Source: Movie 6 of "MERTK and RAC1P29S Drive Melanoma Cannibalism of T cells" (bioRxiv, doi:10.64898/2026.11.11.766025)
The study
The authors co-culture human melanoma lines with Jurkat T cells (a human leukaemia T cell line), living or heat-killed, and ask how the melanoma cells interact with them and what part the small GTPase RAC1 and cell-surface receptors play. RAC1 P29S is an activating mutation found in melanoma.

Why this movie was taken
It follows living T cells with IGR1-RAC1 P29S, a patient-derived melanoma line with endogenous RAC1 P29S and BRAF V600E mutations; a separate movie shows the line reverted to wild-type RAC1. Melanoma cells are labelled with CellTrace-CFSE (green), Jurkat T cells with CellTrace-Far Red (magenta), over brightfield (grey). Single panel with black side bars. One confocal z-slice, 20x, on fibronectin-coated glass, about five T cells added per melanoma cell. Imaging began right after the T cells were added; acquired every 1.5 min for about 12.5 h; printed clock 0.0 to 748.5 min. Scale bar 20 µm. No drug treatment is stated.

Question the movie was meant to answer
How do the melanoma cells and the living T cells behave towards each other over time, and where are the T cells relative to the melanoma cells?

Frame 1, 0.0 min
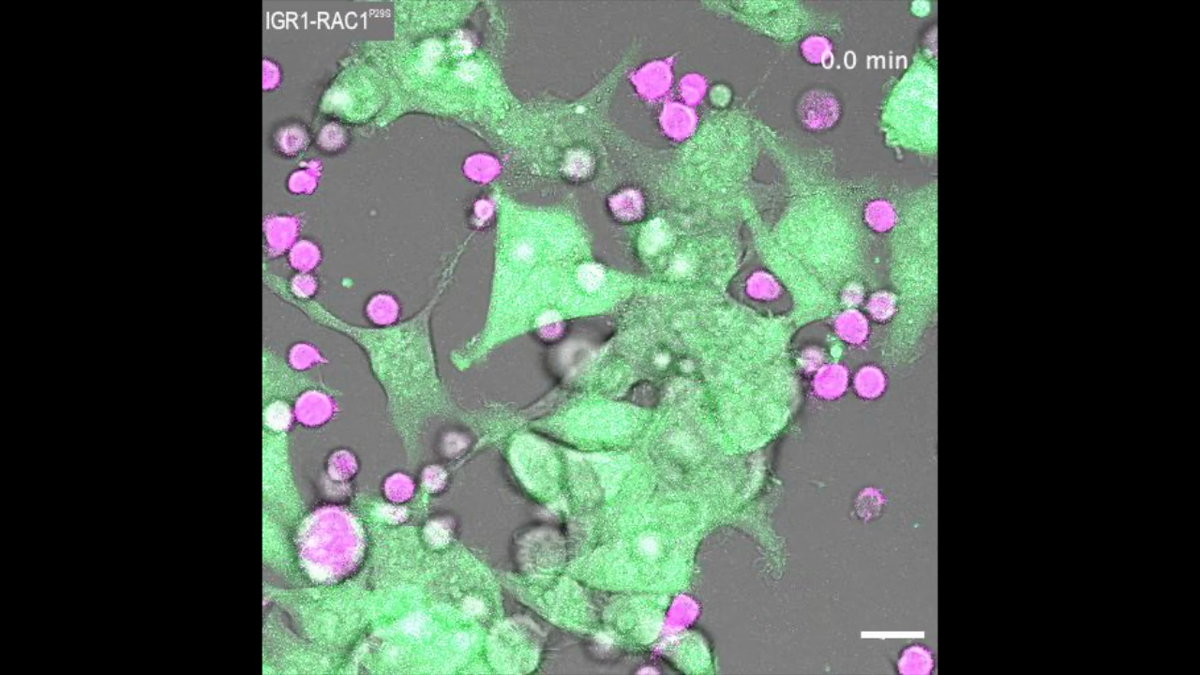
Melanoma cells adhere to fibronectin through integrins and spread by pushing out actin-rich protrusions, a process controlled by RAC1, which drives branched actin assembly through the WAVE and Arp2/3 complexes. The P29S mutant exchanges nucleotide unusually fast, so more RAC1 stays GTP-bound, while BRAF V600E keeps MAPK signalling on. The same RAC1 machinery lets phagocytes wrap membrane around a target. Jurkat cells are small, weakly adherent leukaemic T cells, not known to recognise this tumour and generally poor killers, so contact need not mean immune attack. The co-culture asks whether the two cell types ignore, touch, attack or enclose one another.

At the start, the CFSE-labelled melanoma cells are well spread, some packed into clusters and others stretched into thin processes, so they look adherent and healthy. Most Far Red-labelled T cells are round and have probably only just settled; a few carry short, pointed projections. Most lie on open substrate or against melanoma edges, and one occupies a small gap bordered by melanoma cells. Pale round bodies overlie several melanoma cells, but one optical slice cannot separate T cells resting on top from vesicles or cells inside. No frame yet shows engulfment, so this is the baseline for contact.

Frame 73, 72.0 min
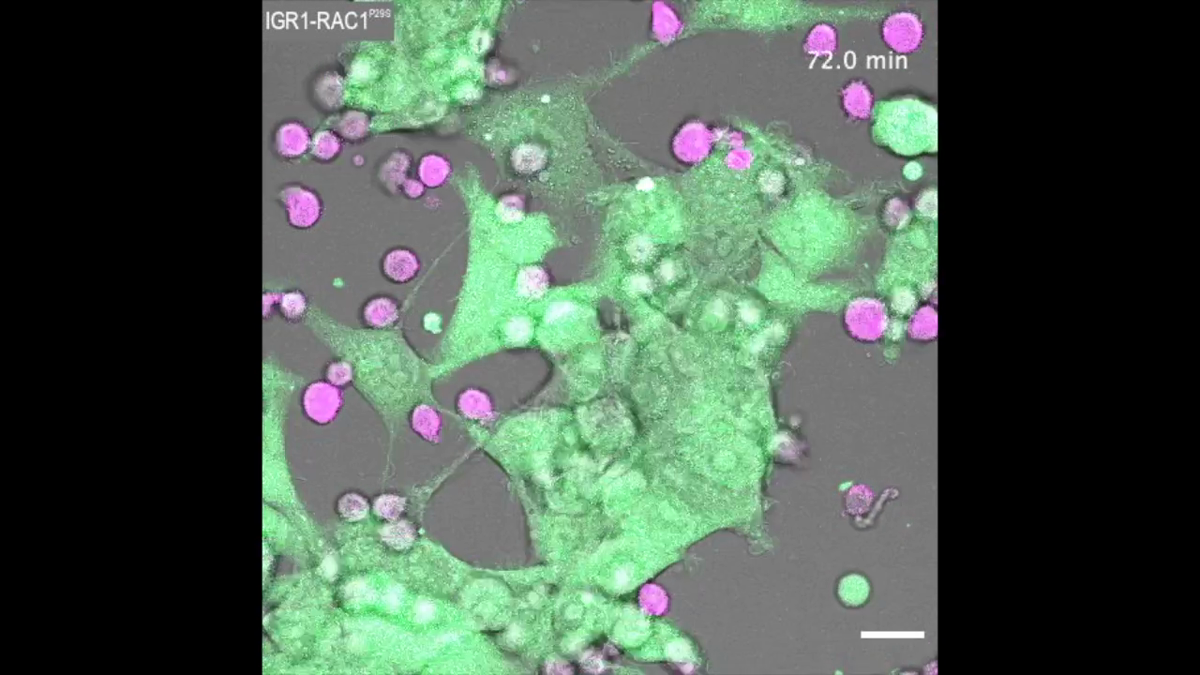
A melanoma cell now takes in pieces of a T cell. The small, bright T-cell body that the authors mark from about 18 min sits at the tip of the upper-right melanoma cell, and CFSE-labelled membrane pushes out beneath it by about 30 min. Around 35 min the body splits. The larger piece, about 6 µm across or half a T cell, lies within the melanoma margin by about 36 min, and the smaller one is behind it by about 62 min as the ruffling margin advances past both. Both stay bright at 72 min. Capture of fragments by RAC1-driven protrusions fits; the body was already small, so it may have been dying or been torn from a T cell, and tight surface attachment is not excluded.

Elsewhere contact looks reversible. On the spread triangular cell, a T cell from the lower margin appears within the outline by about 36 min, but a T cell sits at that margin again at 42 to 47 min, and a pale body over the cell shifts to its upper notch and regains Far Red signal by about 57 min, as expected for T cells crawling over the surface. A T cell stretched from its side by a narrow neck at 36 min has let go by 42 min. The gap that held a T cell closes and that T cell fades; one slice cannot tell covering from internalisation. The melanoma cells stay spread, with no sign of widespread killing.

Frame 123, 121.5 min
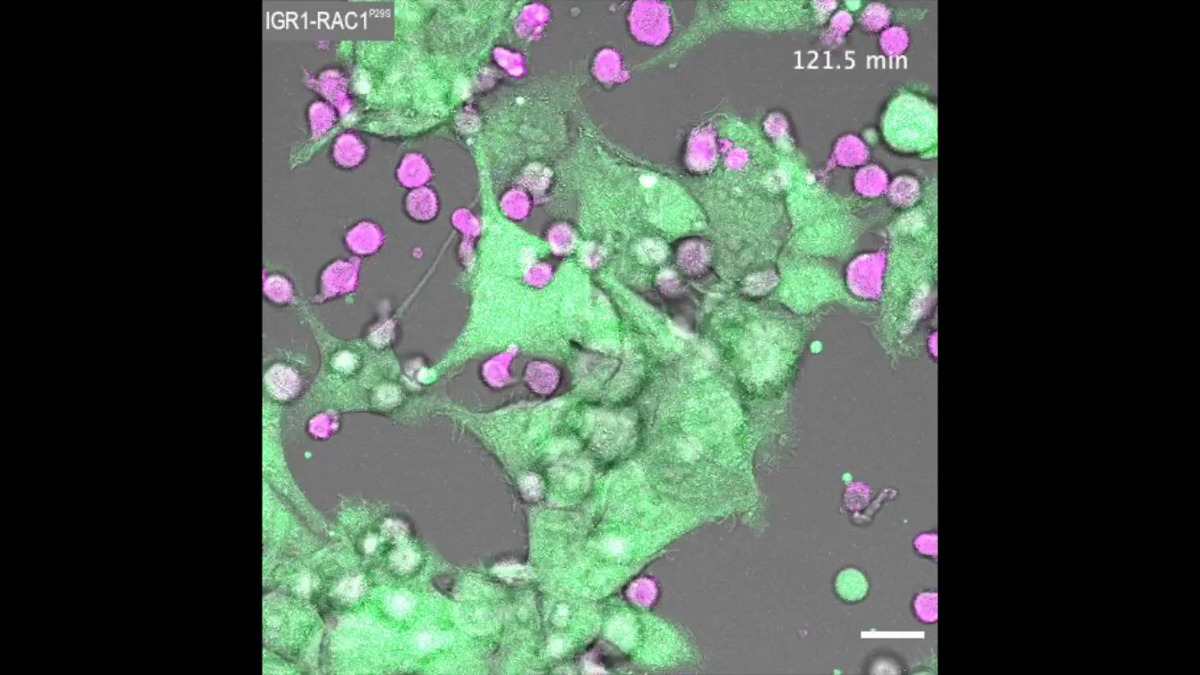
The melanoma cells keep T cells at their surfaces while both cell types remain motile. Several T cells change shape within minutes: one in the enclosed gap stretches, rounds and stretches again, and others elongate near the triangular cell at 114 min. Such cortical remodelling suggests these T cells are alive, so the melanoma cells are not meeting only corpses.

One T cell at the triangular cell's inner edge, irregular at 87 min, appears smaller and bordered by CFSE-labelled cytoplasm at 121.5 min. Membrane wrapping is plausible, but the T cell could lie in a surface pocket. On the neighbouring spindle-shaped cell, a T cell at the margin at 72 min seems to shift inside the outline as a pale body; climbing on top would also dim its Far Red signal in this slice.

Meanwhile the triangular cell retracts a broad lobe and draws out a thin process, and a melanoma bridge lower down breaks by 87 min. This is probably protrusion and contraction during migration, since the cells stay spread.

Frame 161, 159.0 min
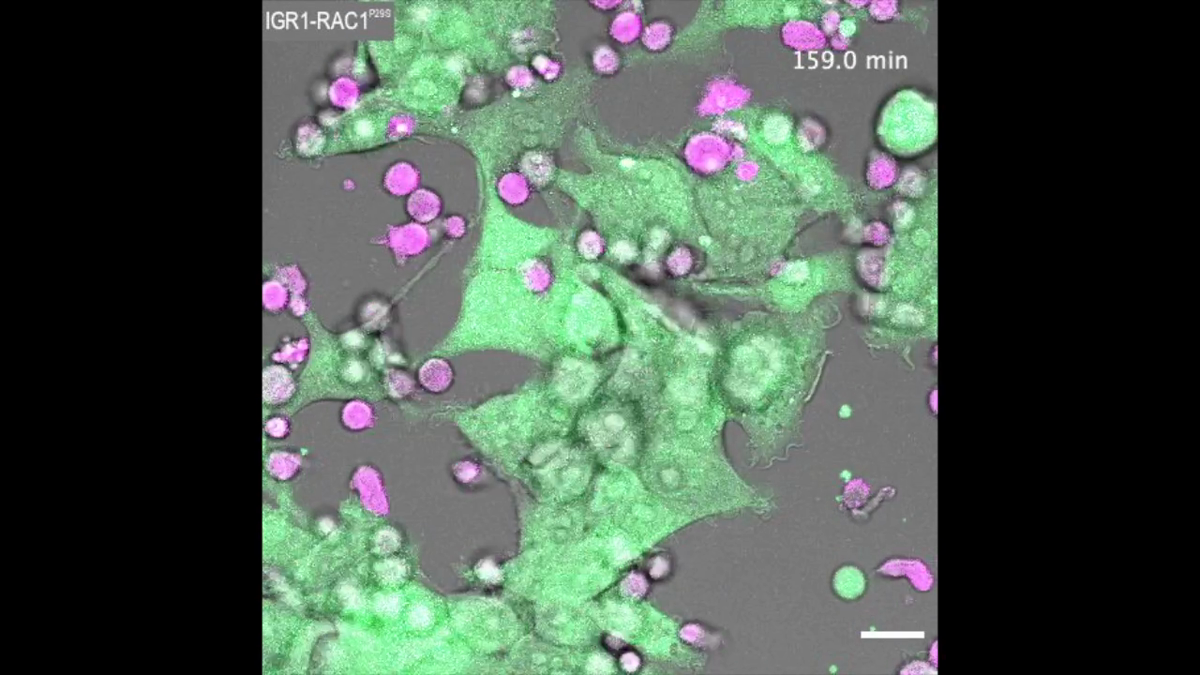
The melanoma cells hold some T cells and lose others, so contact is still dynamic. The T cell on the triangular cell shows this best: it flattens to a wedge, almost disappears into a pale round body near 135 min, then returns as a bright, nearly round cell by 159 min, staying within the melanoma outline throughout. Its recovered Far Red signal argues against steady digestion; it is probably still intact and moving through the slice, either on top or in a roomy pocket.

The lower gap is not a sealed trap. One elongated T cell squirms out of its outer end by about 150 min, while a second rounds up in that mouth, lodged between thin melanoma strands, and is still there at 159 min. Melanoma contraction also opens a new hole beside another T cell near the triangular cell's apex.

Other T-cell material is held more firmly. The larger piece captured in the first hour stays bright within the upper-right melanoma cell, beside an intact T cell still at its edge. A T cell with a pale centre comes into view within the upper-left melanoma process at about 150 min, a new candidate for wrapping. A beaded T cell beside the small left-hand melanoma cell looks like it is dying, probably by apoptosis, but the cause is unknown.

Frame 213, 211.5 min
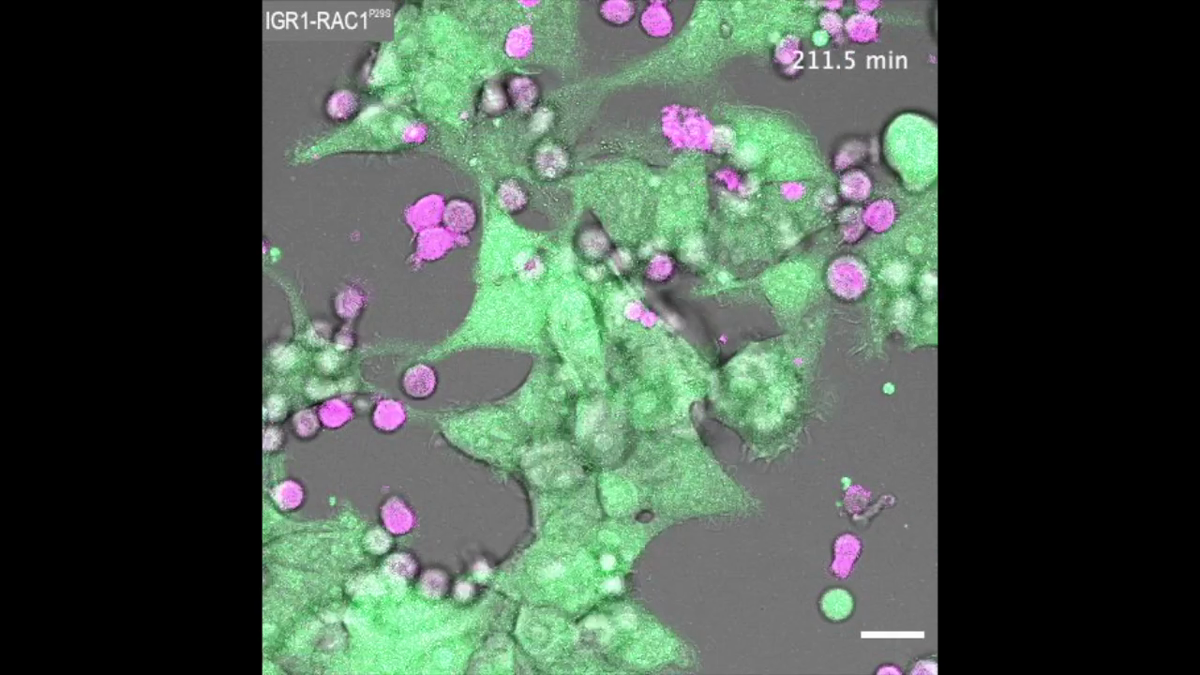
A melanoma cell captures a pair of T-cell bodies. The authors mark them from about 200 min, when both come into view in the narrow gap between melanoma cells, each about half a T cell across and lying among intact T cells. They touch the flanking margin at about 208 min and lie just inside the outline by about 210 min, so they cross the edge within minutes. RAC1-driven membrane ruffles may be drawing them in, though they could still be on top.

T-cell death is probably feeding this uptake. At the junction of the upper-right melanoma cells, a T cell that was round at 159 min crumples by 175 min and is a small, irregular Far Red-labelled remnant by 211.5 min, and its larger neighbour turns granular from about 186 min. Apoptosis followed by capture of the corpse fits best, but killing by the melanoma cell or tearing of a live T cell is possible. The piece captured beside them in the first hour stays compact and bright as it shifts deeper into its melanoma cell.

On the triangular cell, the long-held T cell stays bright until about 195 min, then shrinks to a fleck in a pale round body. This could be early breakdown in a vacuole, but a similar dimming reversed before. Elsewhere, many T cells remain round and outside.

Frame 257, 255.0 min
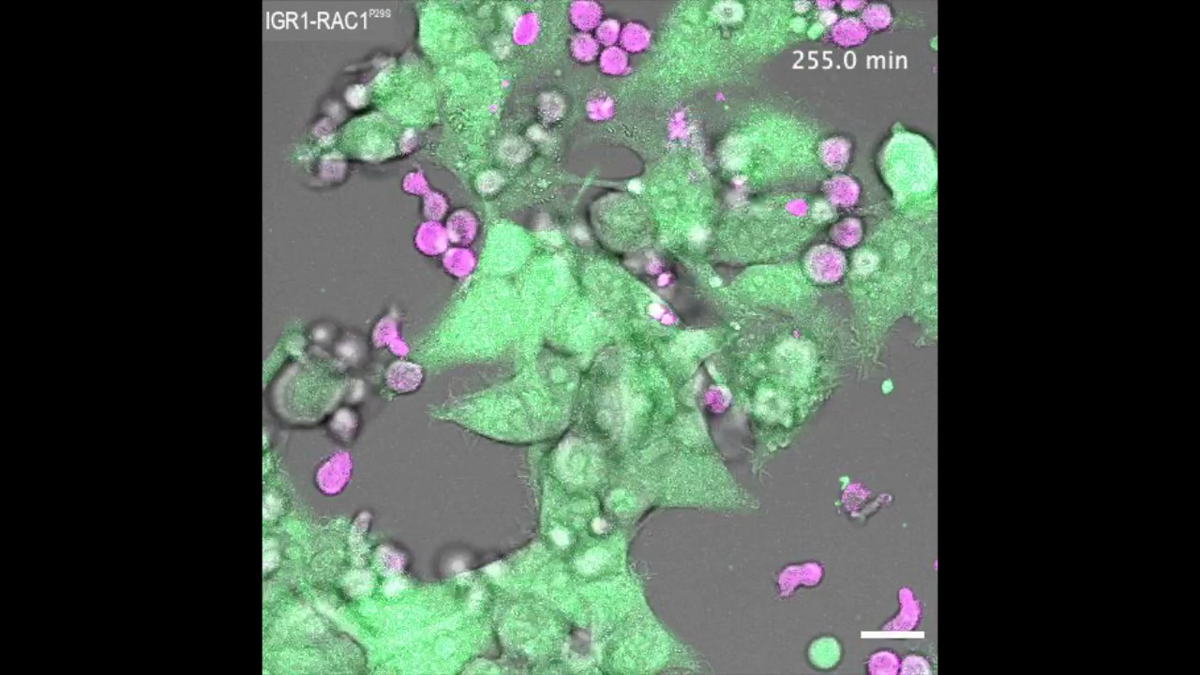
The melanoma cells are remodelling their attachments while captured T-cell material meets different fates. On the triangular cell, the Far Red fleck is gone by 219 min, but the pale body drifts to the outer edge by 234 min, regains faint signal and then leaves the slice. A T cell moving over the surface, or out of an open pocket, fits this better than breakdown in a vacuole. The two small T-cell bodies stay paired just inside their melanoma margin for the whole interval, and the piece captured in the first hour stays bright in the upper-right melanoma cell, which favours firm attachment or uptake. The body within the upper-left melanoma process dims and falls to about half its earlier labelled area, through breakdown or loss of focus. The granular T cell shrinks sharply after 240 min, probably as apoptotic fragments scatter, are taken up or leave focus.

A melanoma cell by the central junction pulls in and rounds up by about 220 min and stays spherical, and the small left-hand melanoma cell loses its bridge and rounds up by 247.5 min, with blurred T cells around it. Mitotic rounding or detachment could explain either; T-cell killing is not shown. Many T cells outside remain intact, and some are elongated and motile.

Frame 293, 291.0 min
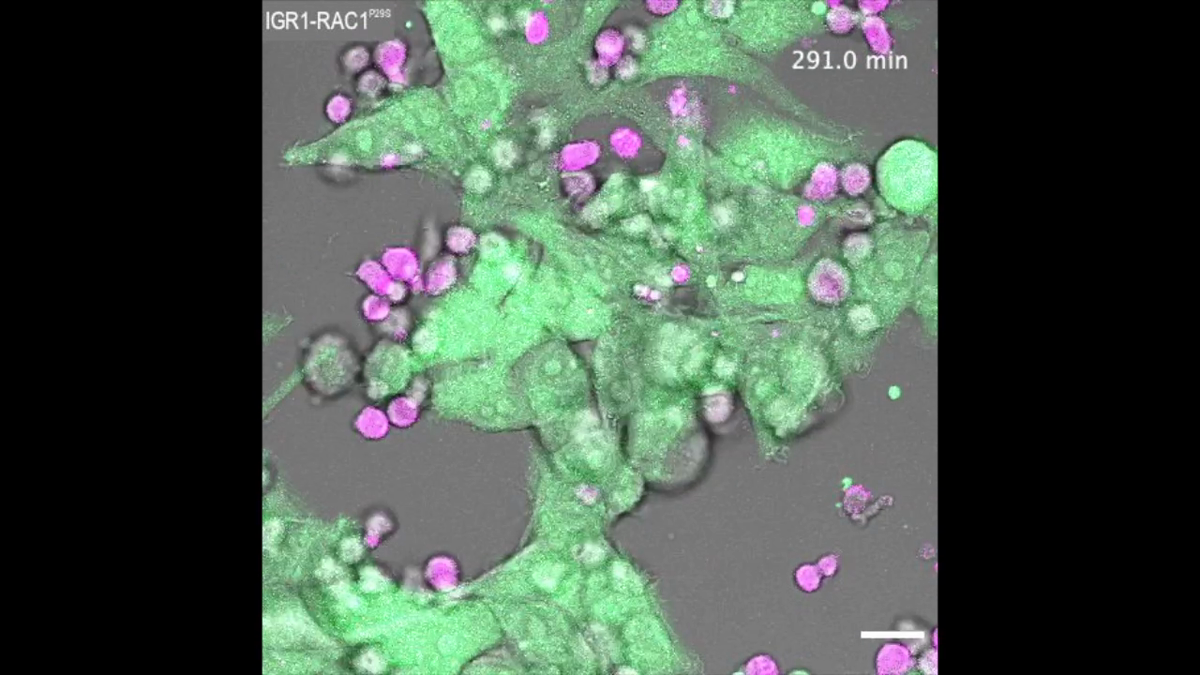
Melanoma cells are dividing while still in contact with T cells. The rounded cell by the central junction elongates at about 260 min and by about 264 min is two similar round cells side by side. The rounded left-hand melanoma cell does the same later: it is one large sphere until about 286 min, stretches by 288 min, and by 291 min two smaller round cells lie in its place. Both fit cytokinesis, so their earlier rounding was probably mitotic rather than T-cell damage. Below the central cluster, another melanoma cell pulls in its pointed process between 273 and 279 min and rounds up.

Two T cells now look like uptake candidates on the central CFSE-bright cluster. One at its tip and one at its upper lobe lose Far Red signal and, by 291 min, are pale round bodies within the melanoma outline. Membrane advancing around them would fit, but so would climbing on top. Around the new daughters by the junction, pale bodies also gather and blur their outlines.

Held material changes too. In the upper-left melanoma cell the body fades to pale by about 275 min, and by 287 min a small Far Red piece lies beside a pale one at the cell's lower edge, so it may be breaking up. The paired T-cell bodies briefly shrink to slivers, perhaps through loss of focus.

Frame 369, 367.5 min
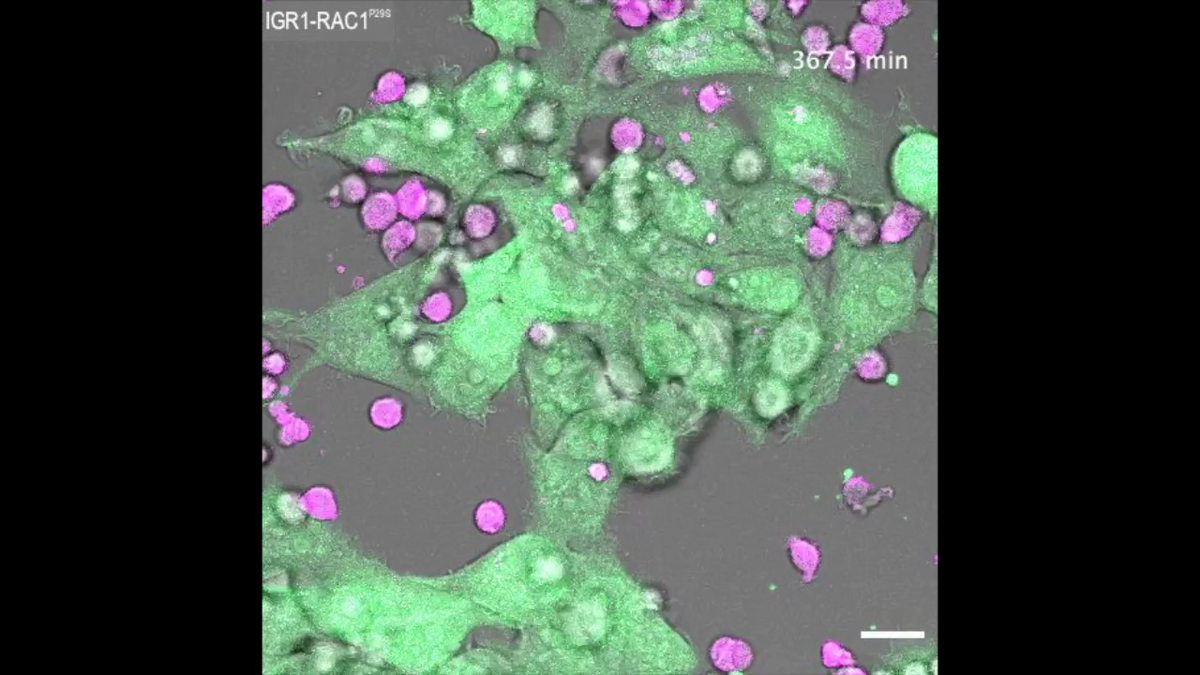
The division in the small left-hand melanoma cell is now clear. Its two round daughters lengthen by 315 min and by about 343 min have re-spread into a flat sheet against the CFSE-bright cluster, probably through integrin adhesion and RAC1-driven lamellipodia. Below the cluster, the other rounded cell stretches and blebs vigorously at about 336 min and is two lobes by about 344 min, so it has probably divided too. Re-spreading brings the daughters among T cells: pale bodies now lie within their outlines, and by 367.5 min one intact T cell sits in a gap between the new sheet and the cluster, surrounded sideways but not shown to be engulfed.

The paired T-cell bodies travel roughly 35 µm through the melanoma group, still together and regaining Far Red signal, so their earlier shrinkage was probably loss of focus rather than breakdown. A vacuole or firm surface attachment could carry them. A single body nearby barely moves, so the whole sheet is not simply drifting. The piece captured in the first hour also stays compact in the upper-right melanoma cell, and the small Far Red piece keeps its place at the lower edge of the upper-left one. Other T cells outside keep changing shape.

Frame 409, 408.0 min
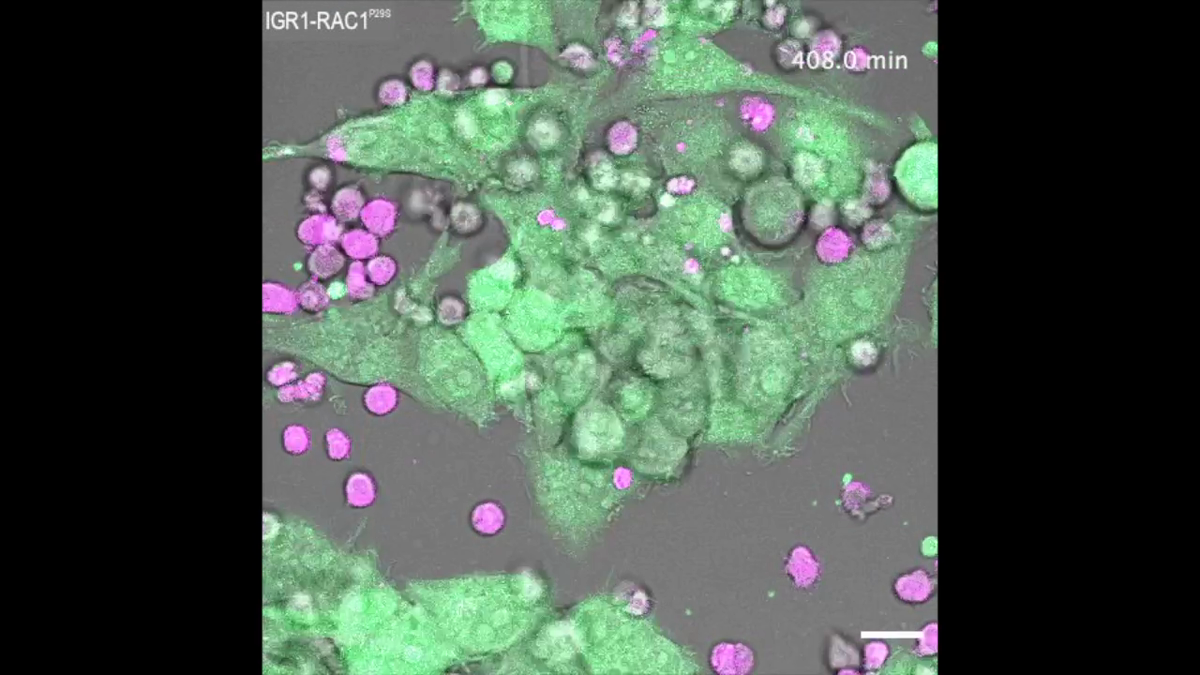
The melanoma cells' hold on T cells again looks loose and partly reversible. The intact T cell in the gap beside the re-spread daughter sheet crosses onto the sheet's margin by 375 min and dims, leaving the gap empty by about 380 min. A faintly labelled T cell sits in the gap from about 390 min, possibly the same cell returning. Over the same period the pale bodies on the sheet leave its interior or collect at its edge, so most were probably T cells moving over the surface, rather than engulfed cells.

Small T-cell bodies behave differently: the pair stays together within the melanoma group, and one remains at the lower process as that process separates from the neighbouring group. In the upper-left melanoma cell, the small Far Red piece shifts toward the tip by about 400 min and then widens into a larger patch, so more of it has come into the slice or more material has joined it. The right-hand melanoma cell rounds into a sphere about 20 µm across from about 372 min, and the piece captured in the first hour rides at its rim until about 400 min, so the cell carries its cargo into rounding, probably for mitosis. Firm attachment or uptake fits all of these.

The CFSE-bright cluster becomes compact and lobed, suggesting contraction. Outside, T cells gather into a loose aggregate.

